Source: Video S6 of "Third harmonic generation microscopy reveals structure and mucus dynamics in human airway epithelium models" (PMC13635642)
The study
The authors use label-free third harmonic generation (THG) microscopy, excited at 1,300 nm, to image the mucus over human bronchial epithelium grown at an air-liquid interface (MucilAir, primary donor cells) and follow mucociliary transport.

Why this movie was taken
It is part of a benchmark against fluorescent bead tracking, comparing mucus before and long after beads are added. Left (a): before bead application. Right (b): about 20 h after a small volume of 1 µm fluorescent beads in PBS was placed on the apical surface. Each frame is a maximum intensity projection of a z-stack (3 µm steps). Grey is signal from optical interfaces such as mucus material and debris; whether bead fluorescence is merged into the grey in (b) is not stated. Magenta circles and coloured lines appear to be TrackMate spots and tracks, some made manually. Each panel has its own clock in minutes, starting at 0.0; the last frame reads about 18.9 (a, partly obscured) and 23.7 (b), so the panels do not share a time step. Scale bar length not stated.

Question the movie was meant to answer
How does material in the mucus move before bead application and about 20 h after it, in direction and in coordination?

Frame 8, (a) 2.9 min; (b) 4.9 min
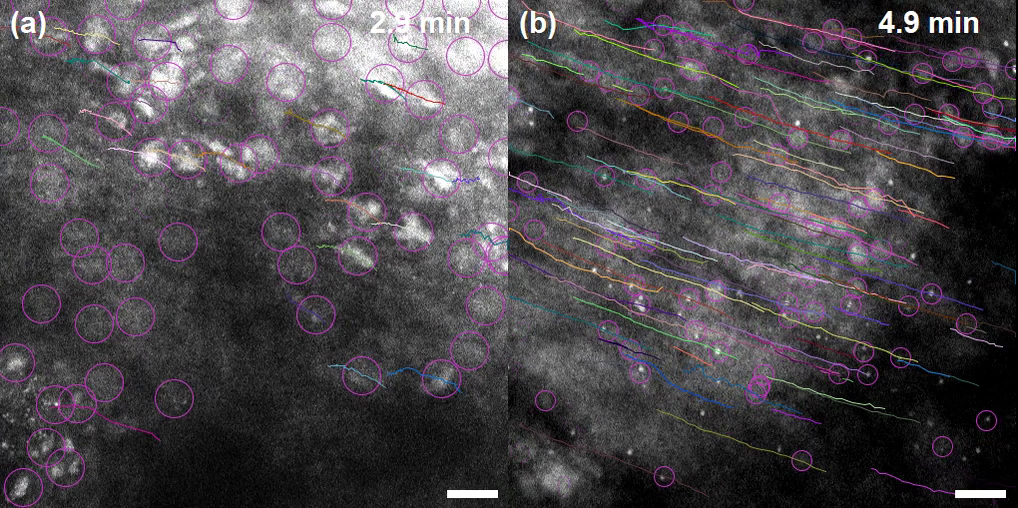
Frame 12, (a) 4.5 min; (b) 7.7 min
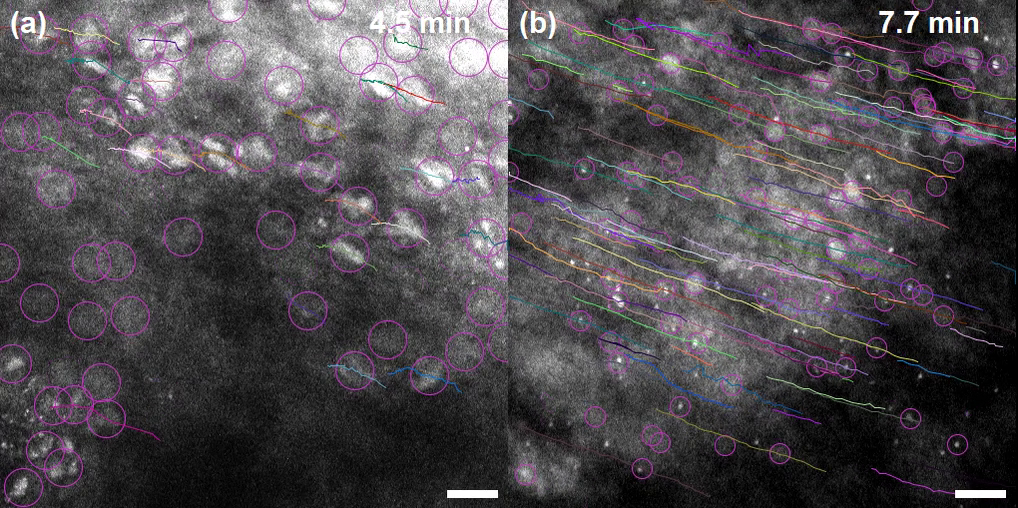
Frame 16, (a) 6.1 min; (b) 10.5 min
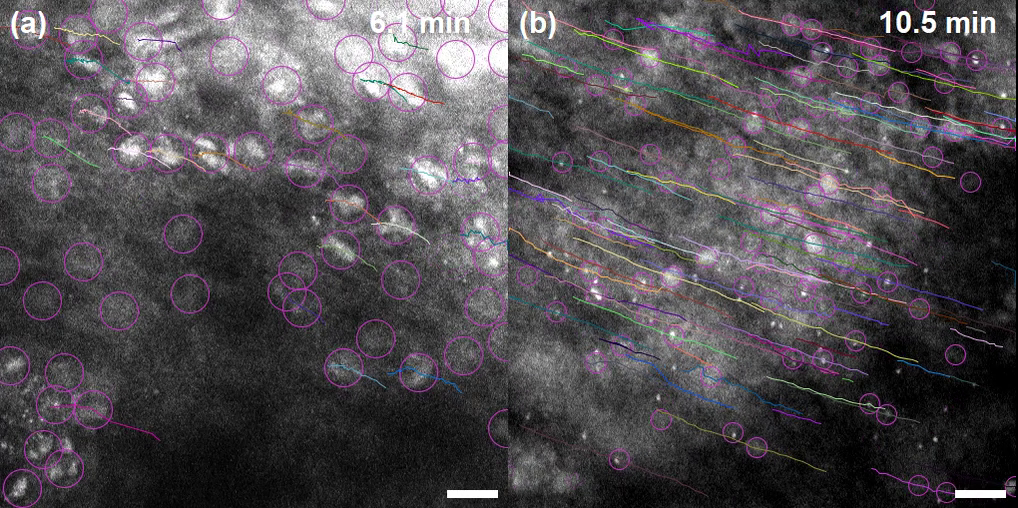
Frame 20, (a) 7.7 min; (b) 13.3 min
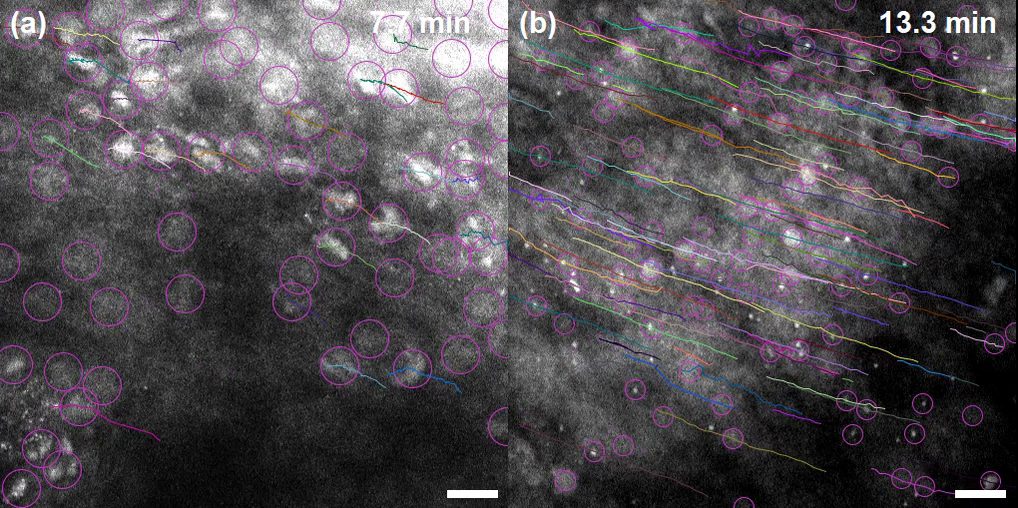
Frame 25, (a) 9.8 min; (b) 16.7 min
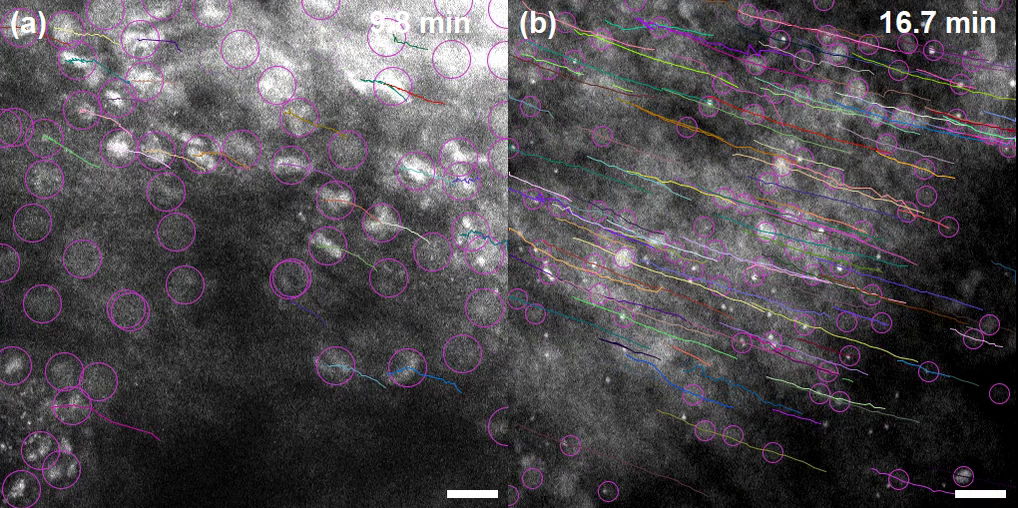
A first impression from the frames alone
Rounded clumps brighten and fade out of step while riding in one sheet. Seen: several rounded clumps sharpen out of diffuse haze and some later dissolve back into it. One near an upper flank is bright around frames 8 to 18 and then becomes diffuse. Two farther upstream are bright around frames 17 to 28 and fade by about frames 31 to 35. Two lower ones are faint at first, then stay or become bright to the end. A small punctum beside one fading clump stays clear. Inference: a single shift of focus or field-wide brightening would not give opposite changes at once. Candidates are clumps rising and sinking through the imaged depth, tilting of the sheet, turning of anisotropic bodies, or real compaction and swelling of mucin. They may be shed cells, mucin granule aggregates or bead clusters wrapped in mucin.

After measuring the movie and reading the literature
Mucus clumps brighten and fade with nearby haze
Cell-sized clumps carried in airway mucus brighten and fade at different times, and in 13 of 15 tracked bodies the raw brightness follows the haze around them more than haze elsewhere, so this projected movie cannot show that each clump is itself changing.

The decisive test is missing: the movie is a projection, and only the unprojected stacks could separate depth from material. A test of smooth regional change also came out negative. The conclusion is therefore modest.

The clumps are real. About 20 h after beads were added, rounded bodies of roughly cell size ride leftward with the mucus. Five were followed through the movie. Pair spacings drift by 4 to 20 pixels while the clumps travel about 130 to 145, so "riding together" is fair, although depth is unseen.

Their brightness does change, and out of step. B climbs from 49 to 94 grey levels above its surroundings and returns to 48. C goes from 42 to the eighties and back to 43. E dips to 58 and ends at 96. Noise is about 3. Four of five vary more than 90% of random haze sites, but none more than the most variable site, and D is ordinary. Frames 1 to 15 are a shared brightening of the whole panel. Across 15 bodies, contrast then fell in six and rose in four, with little change in five. The first reader was right that one field-wide focus or gain change cannot do this, though several of the stated times are off.

Does each clump change by itself? Raw clump brightness follows its own haze better than haze elsewhere in 13 of 15 bodies, and relative to haze 14 of 15 stay inside the random-site range. Some of this agreement is built in, because the core contains haze. After subtracting haze the link is not significant (rho 0.44, p = 0.10), four of 15 bodies go against their haze, and the random-site range is wide. Nearby bodies do not change more alike than distant ones (p = 0.45), so neither tilt nor smooth regional change is supported.

Widths do not decide it. A and C broaden while fading, as defocus or dissolving might give; B narrows; D is steady. A single dot beside B stays constant while the haze rises several-fold, which speaks against pure gain, but it nears the display ceiling mid-movie.

I favour a local cause shared by clump and haze in the projection (45%), with axial movement or depth cropping next (25%). Real material change is possible but unselected (8%). Bodies in S5a and S3c also peak at different times; most in S3a share one decline. The paper tracks such bodies but does not report their brightness in the text read. THG brightness is known to depend on geometry and field distortion. This is low-interest: an ordinary limit of projected THG movies until the stacks are examined.

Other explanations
1. Axial movement or a cropped depth range. FOR: bodies sit at many heights in xz movie S2; speed varies with height; A and C broaden as they fade (half-height radius 8.4 to 10.4 px and 8.0 to 9.4 px), as defocus might give. AGAINST: B narrows as it fades (8.5 to 7.1 px); small relative drift; if planes fill each 41.8 s volume the stack is up to about 195 um deep (inference). Projection range is not stated. About 25%.

2. Real compaction, swelling or hydration of single clumps. FOR: contrast residuals remain, and radii change by about 1-2 px in 3 of 5 clumps. AGAINST: the changes have opposite signs (A, C up; B down) and D stays at 8.8-9.6; no control for radius error. About 8%.

3. Turning of anisotropic bodies. THG depends on geometry and field distortion. Clumps look round throughout. Untested. About 8%.

4. Overlay, label or tracking error. Coloured strokes cross cores; A is lost after f31. Core saturation is at most 4%. About 9%.

5. Field-wide gain or focus shift alone. Cannot give opposite changes after f15 (4 up, 6 down). The dot beside B also stays constant while haze rises several-fold in unclipped frames. It could still contribute to the shared early rise. About 2%.

Remainder, other causes: about 3%.

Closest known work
Nearest opened: PMC13635642 (source). Same bodies, called mucins or cellular debris, followed for position. What is left: their individual brightness time courses, as a description only.

PMC10185661 (opened, passages): THG contrast is altered by excitation-field distortion from index heterogeneity and depends on geometry and polarisation. Same caution on reading THG brightness as material; differs in using glass pipettes, no mucus, no time course.

PMC13672628 (opened, passages): reflection microscopy in airway cultures where mucus-surface slope changes brightness; different contrast and far faster time scale.

PMC8849342 (opened, passages): 1,300 nm high-pulse-energy imaging, scattering and aberration reduce signal; tumour and bone.

PMC3553101 (search entry only): micro-OCT of airway cultures with transport; not opened.

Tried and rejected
Regional grouping: suggested by the five clumps but not upheld over 15 bodies (Mantel p = 0.45). Plane or tilt: negative. Inpainting of overlays gave falsely smooth discs, so coloured pixels were masked instead. Automatic linking of all peaks mixed beads, clumps and overlays; only broad tracks were kept. Automatic following of dots jumped between targets; only the dot beside B was re-followed from B's track. Panel (a) of the main movie gave contrast/haze correlation positive in only 5 of 14 detections (against the haze reading); these include static structures and were not checked by eye, so they are reported but not relied on. S5a, S3c and S3a were positive in 11 of 12, 10 of 12 and 12 of 14. The xz interface height in S2 was unreliable. Six literature searches found no report of single clumps fading in mucus (34 include one further search on micro-OCT).

